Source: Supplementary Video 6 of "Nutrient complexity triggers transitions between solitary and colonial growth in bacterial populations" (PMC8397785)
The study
The authors grow the aquatic bacterium Caulobacter crescentus in microfluidic chambers fed with either the polysaccharide xylan or its monosaccharide xylose, and follow the growth and behaviour of single cells. Division in this species gives two cell types: a sessile stalked cell and a flagellated, motile swarmer cell.

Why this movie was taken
It is part of a swimming assay checking whether the physical properties of the xylan medium affect cell mobility; a companion movie shows xylose. Cells were put into chambers fed with 0.05% xylan (label "Xylan"). The strain is probably wild-type CB15, but the caption does not say. Single panel, grey-scale, apparently phase contrast, with cells dark; no fluorescent marker is shown. The chambers are 0.56 µm high, so cells lie in one layer, and medium diffuses in from a flow channel. Imaged at 7.5 frames per second, 30 frames, about 4 s; the printed clock shows whole seconds, 0 to 3 s. Scale bar 5 µm.

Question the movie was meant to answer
Over a few seconds in xylan medium, which cells change position, if any, and how do they move?

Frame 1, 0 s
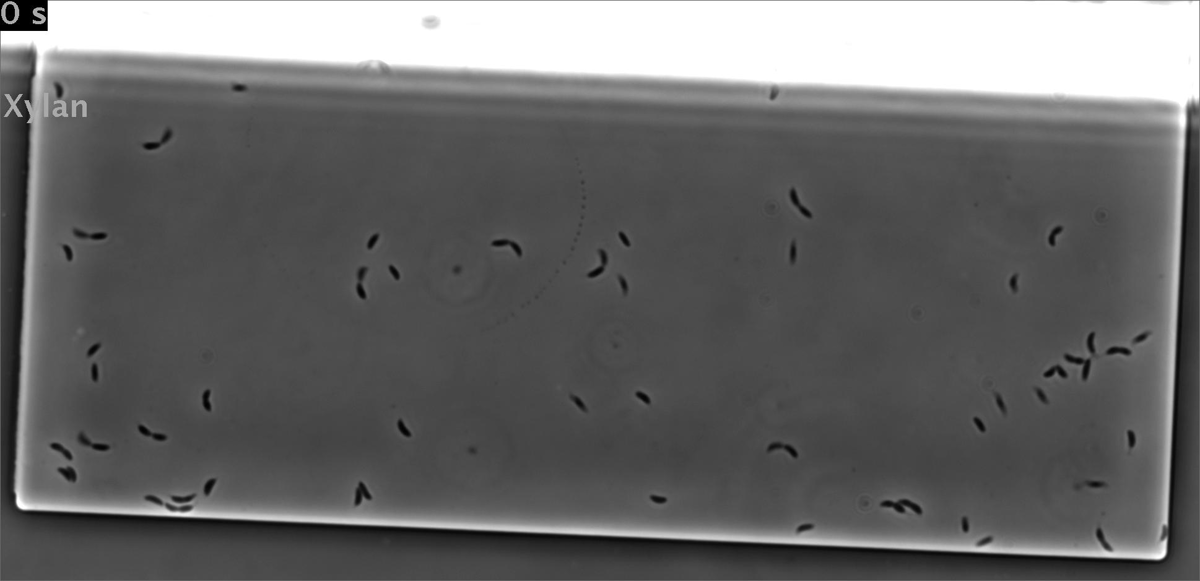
Caulobacter crescentus is spread through the chamber in one thin layer, as single curved cells and joined pairs, about fifty in all. Several pairs narrow sharply between two halves, as in the lower corner of the close-up, so these are probably predivisional cells close to separating. In this species, division yields a stalked cell, which can anchor through the holdfast at its stalk tip, and a swarmer, which swims by rotating a single polar flagellum and must differentiate into a stalked cell before replicating its DNA. Flagella are not resolved here, but a few probable stalks are: in a small cluster near a side wall, faint thin processes lead from at least two cells to a common point around which four bodies radiate, and a single cell nearby bears a similar process at one pole. The cluster is most likely a rosette, stalked cells joined near their stalk tips, as known from other cultures (PMC7568532). Most other cells cannot be typed.

Xylan is too large to import intact; bacteria generally cut such polymers with enzymes outside the cytoplasm and take up the fragments, which neighbours may share. A dissolved polymer could also thicken the medium and hinder swimming, the possibility this assay tests. Free-swimming swarmers typically cover tens of micrometres per second, so 7.5 frames per second should catch them, although the ceiling, about one cell-width high, may slow them.

The population is otherwise sparse. Some cells or halves are blurred, suggesting tilt, wobble or fast motion, but one frame cannot separate swimmers from attached cells.

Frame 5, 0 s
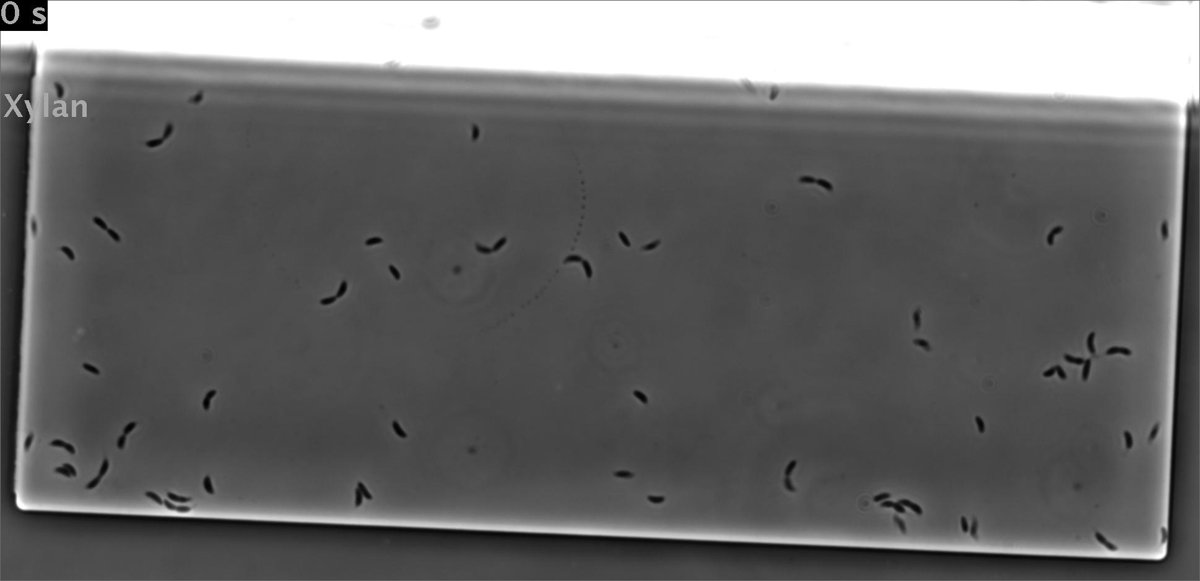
Both single cells and predivisional pairs swim in xylan medium. In about half a second, one single cell near a side wall runs straight to the wall, roughly six body lengths, while another passes a pair in mid-chamber and leaves through the open side. Neighbours stay put or head elsewhere, so the runs are flagellar propulsion rather than flow. The straight runners are probably swarmers.

The pairs travel less and turn more. One above the lower corner turns steadily clockwise through about 100° while its centre drifts along an arc barely one pair-length long. Others turn about a quarter turn between frames, probably too fast for Brownian rotation. A predivisional Caulobacter already carries a flagellum at its swarmer pole; here its thrust probably bends into tight circles against the nearby surfaces.

The largest group, about half of the cell bodies, hardly moves, including the side-wall rosette and several cells along the closed wall; holdfasts or surface contact could hold them. Some of these single cells only pivot in place, as a cell tethered at one pole would.

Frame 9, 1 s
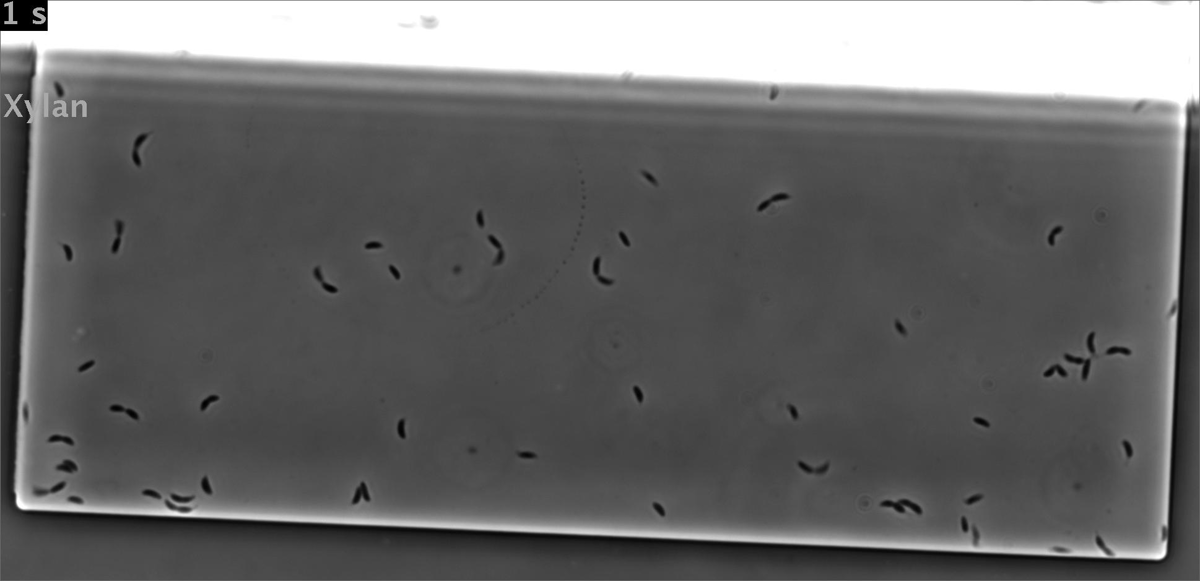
Swarmer-like single cells keep swimming, and the chamber walls now steer some of them. One slides steadily down a side wall for about ten body lengths in half a second. Another follows that wall into the corner, slips past a predivisional pair and emerges along the closed wall. Swimming bacteria often hug surfaces this way because thrust presses them against the wall.

A mid-chamber cell makes three even, straight steps, then nearly stops, shifting slightly back. This could be a motor reversal within one frame interval, since Caulobacter alternates forward and backward swimming; a brief pause is also possible.

The pairs still mostly rotate: the one above the corner turns another 80–90° and then halts, with little travel. The upper blurred pair, which had turned anticlockwise and then paused, now turns clockwise, so a pair can change sense, possibly through a motor reversal. Another pair stops turning and starts a straight run of about one pair-length, so pairs can also swim along a straight path.

At the closed wall, a single cell slides past a group of three bodies that stays put, so this group is held more firmly than the cell brushing it. The rosette stays fixed too, probably anchored. Xylan plainly permits swimming; whether it slows it needs the xylose comparison.

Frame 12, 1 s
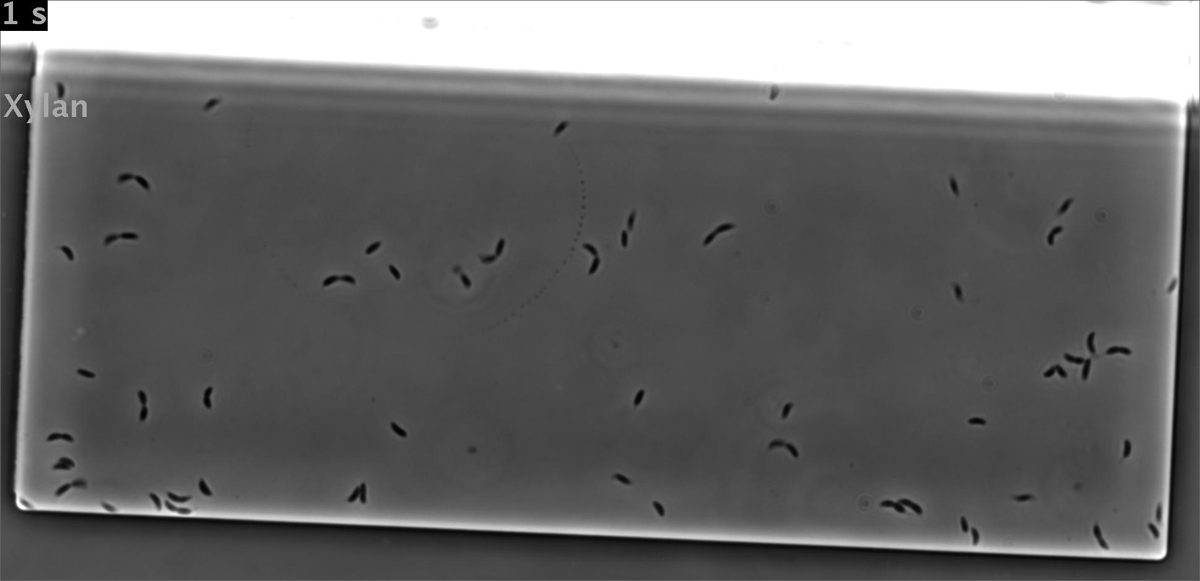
Flagellated single cells are now entering from the feeding channel: at least four swim in through the open side along separate headings, so bulk flow alone cannot be carrying them. Two near one end of that opening run almost straight, about two body lengths per frame. Two others, farther inside, circle clockwise and close loops 7–8 µm across, so single cells also curve, perhaps through drag against floor or ceiling. The mid-chamber cell that had nearly stopped now swims back along its own path, so it did reverse, as expected if its motor changed direction. The cell following the side wall reaches the corner and slows there.

The pair above the corner resumes turning, about 65° with little drift, so its earlier halt was a pause. Two other pairs spin in opposite senses: in each, one half stays blurred and marks the direction. The upper one makes about three quarter-turns in 0.4 s, while the corner pair makes roughly half a turn the other way. Opposite motor directions, or thrust against opposite surfaces, could explain this. The blurred half could be the swarmer half rolling rapidly about its long axis, which predivisional cells do in the seconds before separation (PMC9568603); tilt out of focus is the alternative.

One pair does not spin at all but runs straight for nearly two pair-lengths, at about 17 µm/s. The rosette remains fixed.

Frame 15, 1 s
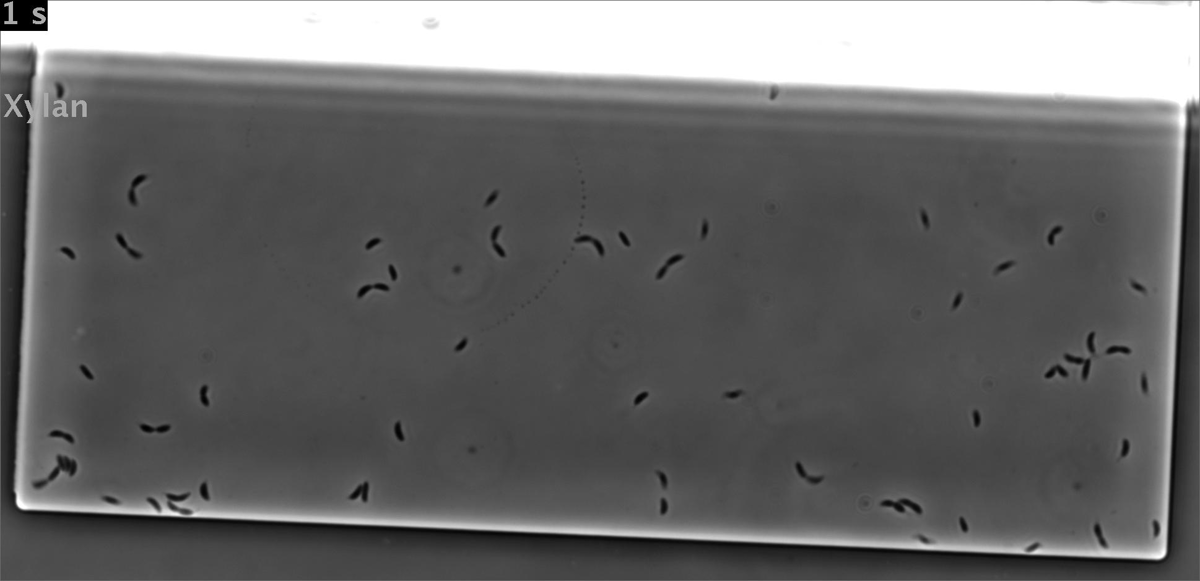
Single cells now reveal how steadily, and how variably, the flagellum drives them. One entering from the channel cuts diagonally inward in even steps, and another leaves into it, so exchange runs both ways. Two others swing through near U-turns in 0.4 s, one clockwise in mid-chamber and one anticlockwise near a side wall. These opposite turns fit drag against floor versus ceiling, or forward versus reverse swimming. A slower mid-chamber cell advances evenly while its body tilts alternately left and right. It probably rolls, as free-swimming Caulobacter bodies are known to do when counter-rotating against the flagellum.

A nearly still cell toward that side wall, which had been circling just before, most likely swims off as another passes it, so brief stillness need not mean anchoring.

Pairs divide into turners and a runner. The pair above the corner turns another 90° with modest drift, and the upper blurred pair keeps its sense for over half a turn, showing sustained torque. A third keeps running straight for about another one and a half pair-lengths without turning. The corner pair pivots into its neighbours, while the rosette stays put.

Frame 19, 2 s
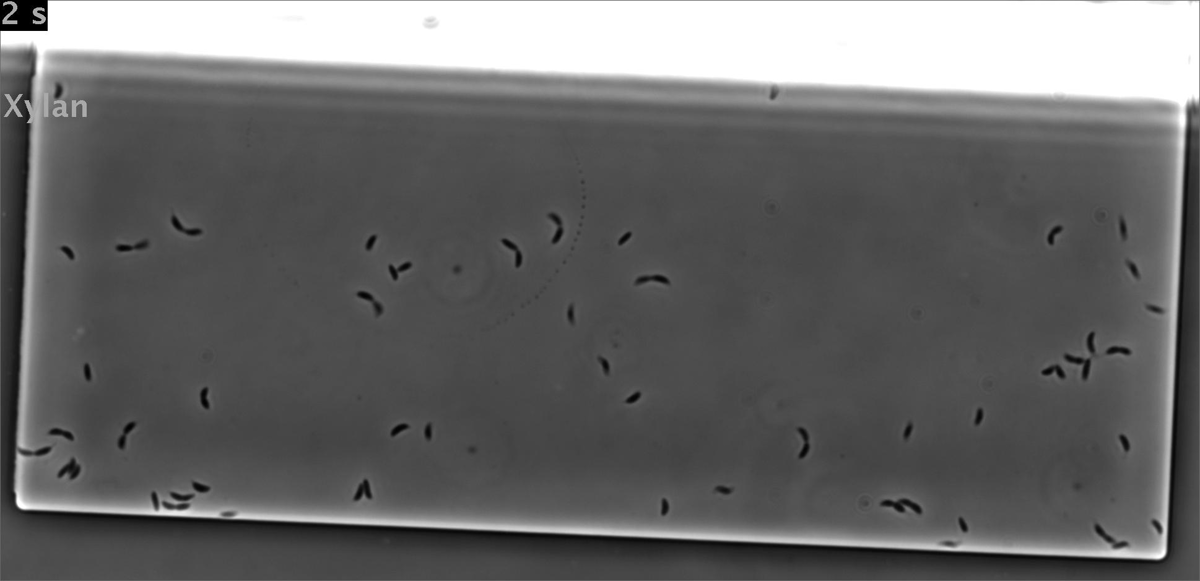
Predivisional pairs now switch between spinning and running, so flagellar thrust shapes where they sit and several are clearly not anchored. The upper blurred pair makes over three quarters of a turn in about half a second, in the same sense as before, with its centre almost still, and a mid-chamber pair turns over half a turn the opposite way. The upper pair's neighbour instead stops spinning and runs nearly two pair-lengths along its own axis; a mid-chamber pair runs over one pair-length and then turns again. Much of the spinning is tight circular swimming: the pair above the corner turns about 120°, and its centre has now closed a clockwise circle about 4 µm wide in about two seconds, while a pair nearer the closed wall circles as tightly in about 0.7 s. The corner pair separates from its neighbours, reaches the side wall and pivots there, so that contact was not permanent adhesion.

Single swimmers still convert thrust into travel. One glides along the closed wall, slipping beneath a resting group that barely shifts. Another runs straight past a nearly still cell, while a third makes a U-turn beside them. Close passes therefore move resting cells little, which favours holdfast or surface contact, although one cell pivots in place without leaving. One swimmer exits into the channel, and the rosette remains fixed.

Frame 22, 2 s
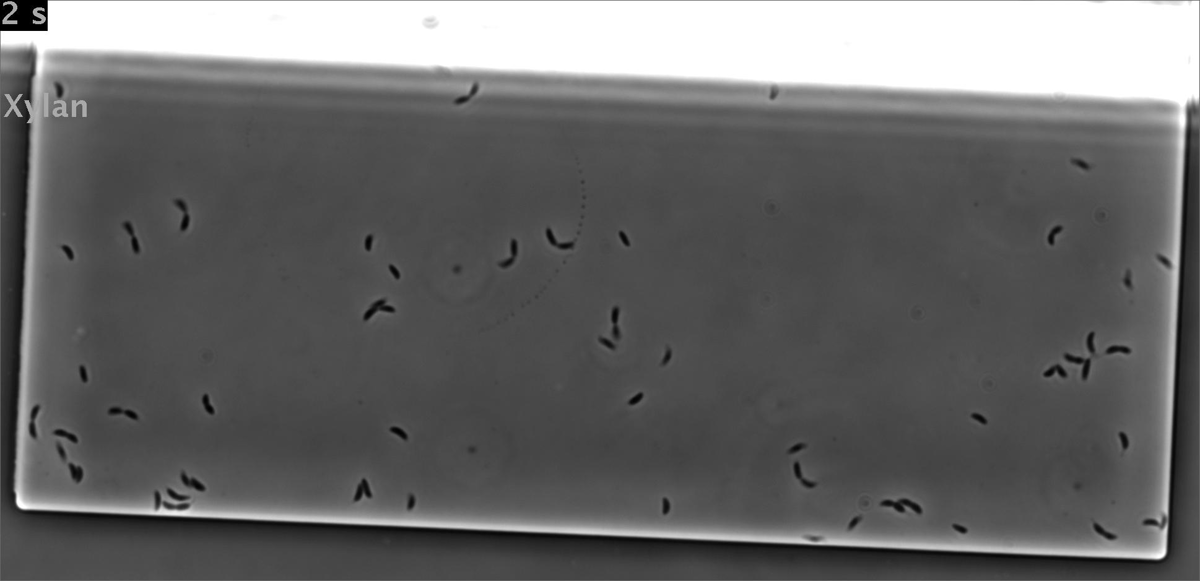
Predivisional pairs keep rotating under steady thrust, but their turning sense differs from pair to pair. The upper blurred pair and its neighbour, which has resumed spinning after its run, each make about three quarter-turns clockwise in 0.4 s, assuming less than half a turn per frame. In mid-chamber, one pair turns at least as far anticlockwise beside another turning about a third of a turn clockwise. Such close neighbours turning oppositely argue strongly against shared fluid rotation and point to each cell's own motor direction or surface contact.

Other pairs travel: one mid-chamber pair moves nearly two pair-lengths while swinging a quarter turn, and another enters from the channel. The corner pair swings flush against the side wall and edges along it.

Single swimmers still run. One glides along the closed wall at over two body lengths per frame, and another passes a resting group that barely shifts. A third wedges into the other wall group, tilting a member, so contact there is not entirely rigid. The rosette stays fixed.

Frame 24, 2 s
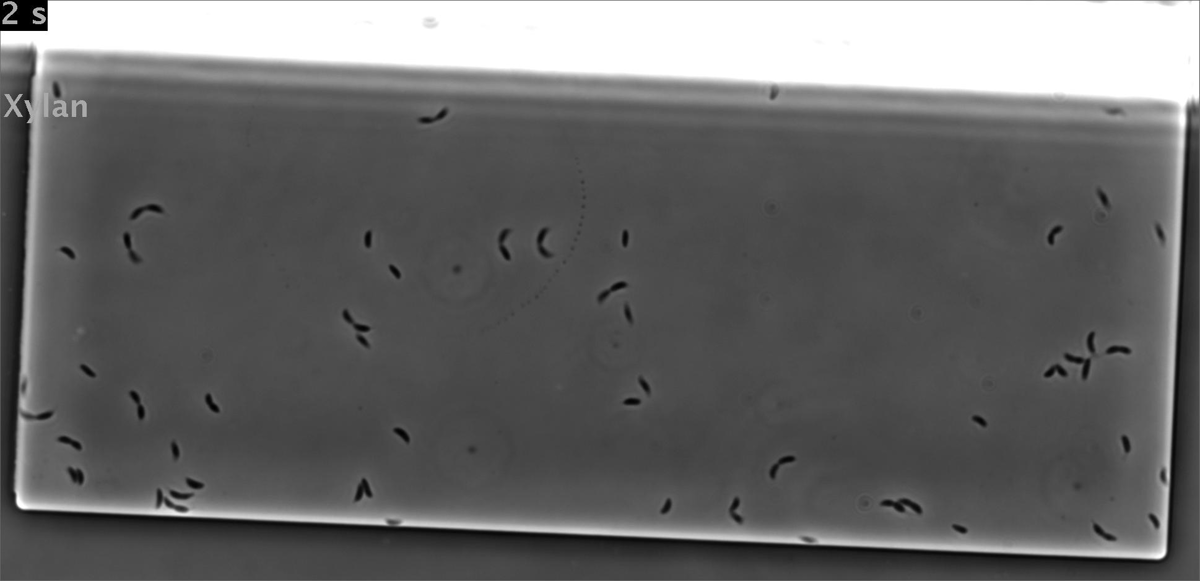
The walls redirect swimming cells without stopping them. One single cell strikes the closed wall nearly end-on, swings parallel and glides along it at about one body length per frame. Another arriving at a slant does the same, as expected if thrust presses a turning cell against the surface.

Contact between cells is similarly brief. In mid-chamber two swimmers cross side by side and continue on separate paths, and a nearly still cell pivots as one approaches it. A swimmer probably slips past the corner pair too, and that pair swings almost 90° off the side wall. One cell leaves a wall group, most likely the earlier intruder, then nearly stops.

Predivisional pairs vary their motion: in mid-chamber one turns over half a turn anticlockwise, while its neighbour turns clockwise and then almost halts. The upper blurred pair makes another half-turn clockwise almost in place, but its neighbour stops spinning and runs about one pair-length, and the pair that entered from the channel keeps moving inward with little spin. The rosette stays fixed.

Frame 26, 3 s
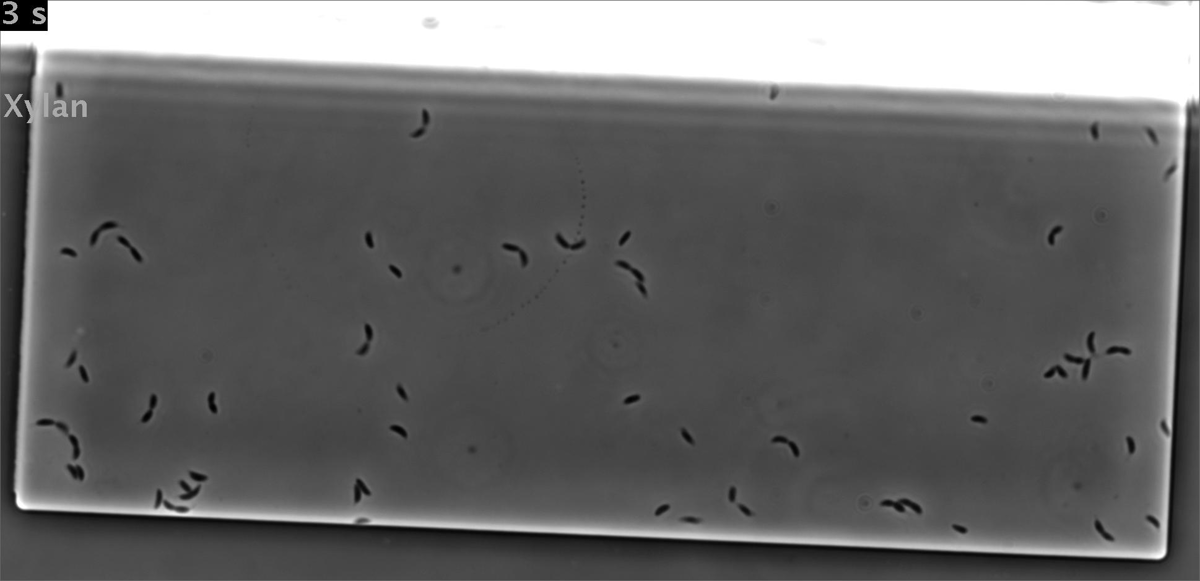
Swimmers run in opposing directions at the same place, the clearest sign yet that flagella, not flow, carry them. Near one side wall, two single cells head toward the channel, the faster at over two body lengths per frame. A third, most likely one that came in beside them, heads inward along that wall. In mid-chamber, two other swimmers leave their neighbours in straight, even steps of nearly two body lengths.

A swimmer meeting a predivisional pair ends up at the pair's end as that pair swings about 70° clockwise. The pair's own torque may contribute to this turn. Another swimmer most likely enters a group by the closed wall and rearranges it, so its members are not all firmly held.

Two adjacent pairs turn anticlockwise: one makes over half a turn, while the other, which turned clockwise before, stops after a quarter turn and shifts almost one pair-length. The corner pair, now off the side wall, turns anticlockwise as well. The upper blurred pair keeps turning clockwise, while its neighbour runs on for over a pair-length with little spin, so pairs near one another can be in different modes at the same moment. The rosette stays fixed.

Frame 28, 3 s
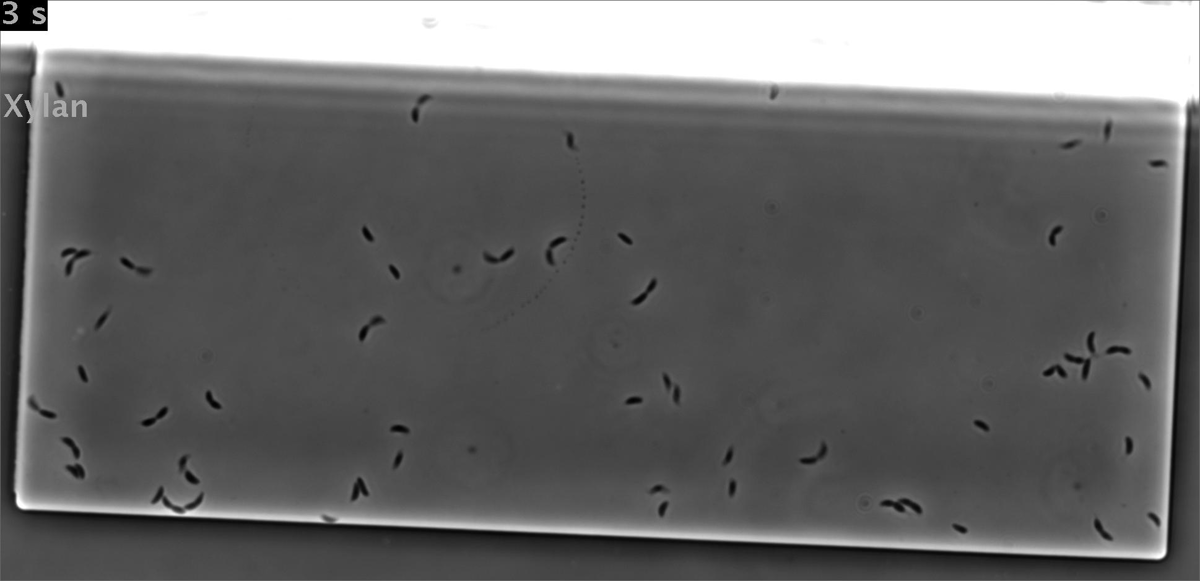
Single cells still swim whenever their flagella drive them. Near one side wall, a cell holds still for one frame interval, then runs about two and a half body lengths along its own axis while its neighbour stays. That is the clearest sign yet that stillness need not mean anchoring; its motor may have paused. In mid-chamber, one swimmer leaves a predivisional pair at nearly three body lengths per frame and draws alongside another coming the opposite way. A third probably slips past a resting cell, which only tilts.

Predivisional pairs keep turning in both senses. In about a quarter of a second, two mid-chamber pairs turn anticlockwise, one by about 150° and the other by over 200°, and the pair that entered from the channel makes about half a turn the same way. Three others turn 80–115° clockwise, one of them only about 7 µm from an anticlockwise pair. Each cell's own motor direction or nearer surface therefore seems to set the sense, and nearly still cells between them argue against swirling fluid. Another pair travels about a pair-length and collides with a single cell, which barely shifts, probably held at the surface.

At the closed wall, a group opens up as some members pull away, so its contacts were loose. The rosette stays fixed.

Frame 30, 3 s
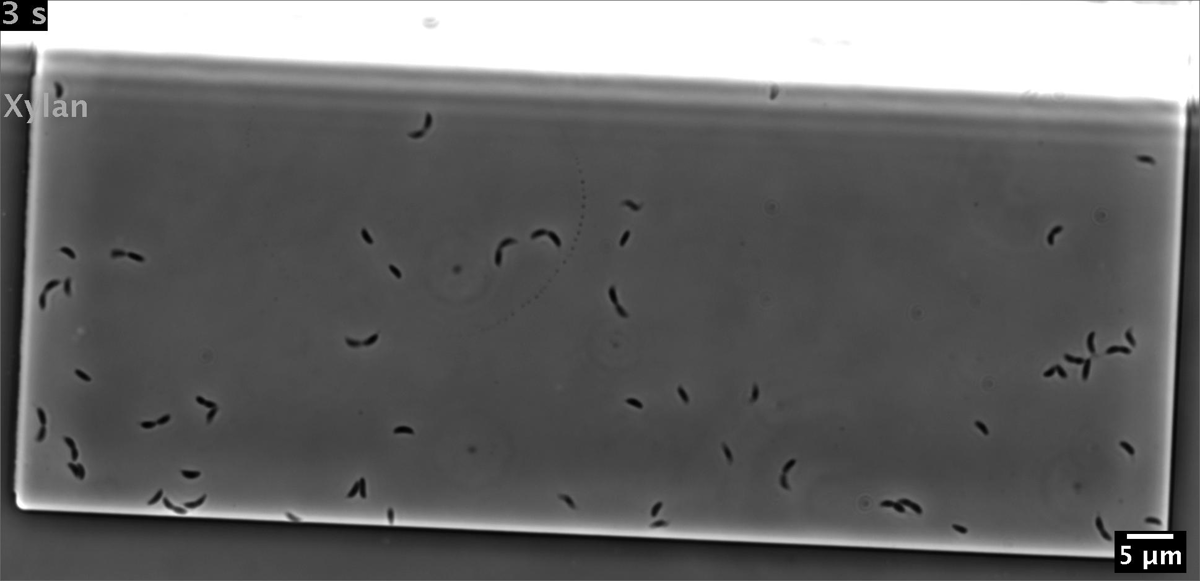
Single Caulobacter cells swim fast in xylan to the end. One leaves a resting neighbour near the closed wall and covers about 5 µm per frame, near 40 µm/s by the scale bar. Another leaves a loose group, runs to a nearly still cell and lodges against it, so meetings form and dissolve groups within fractions of a second. A swimmer also reaches the rosette by the side wall and slides past its outer member, which barely yields; the core stays fixed, probably by holdfasts.

Predivisional pairs still turn in both senses. The upper blurred pair turns about 165° clockwise and a mid-chamber pair about 110°, while two other mid-chamber pairs and the pair nearest the channel turn about 150° or more anticlockwise. Most of these keep the sense they had before, as expected if each pair's own motor direction or nearer surface sets it. One single cell pivots about 90° without leaving its spot, possibly tethered.

Xylan medium therefore permits vigorous swimming alongside spinning and near-stationary cells; whether it slows cells still needs the xylose comparison.

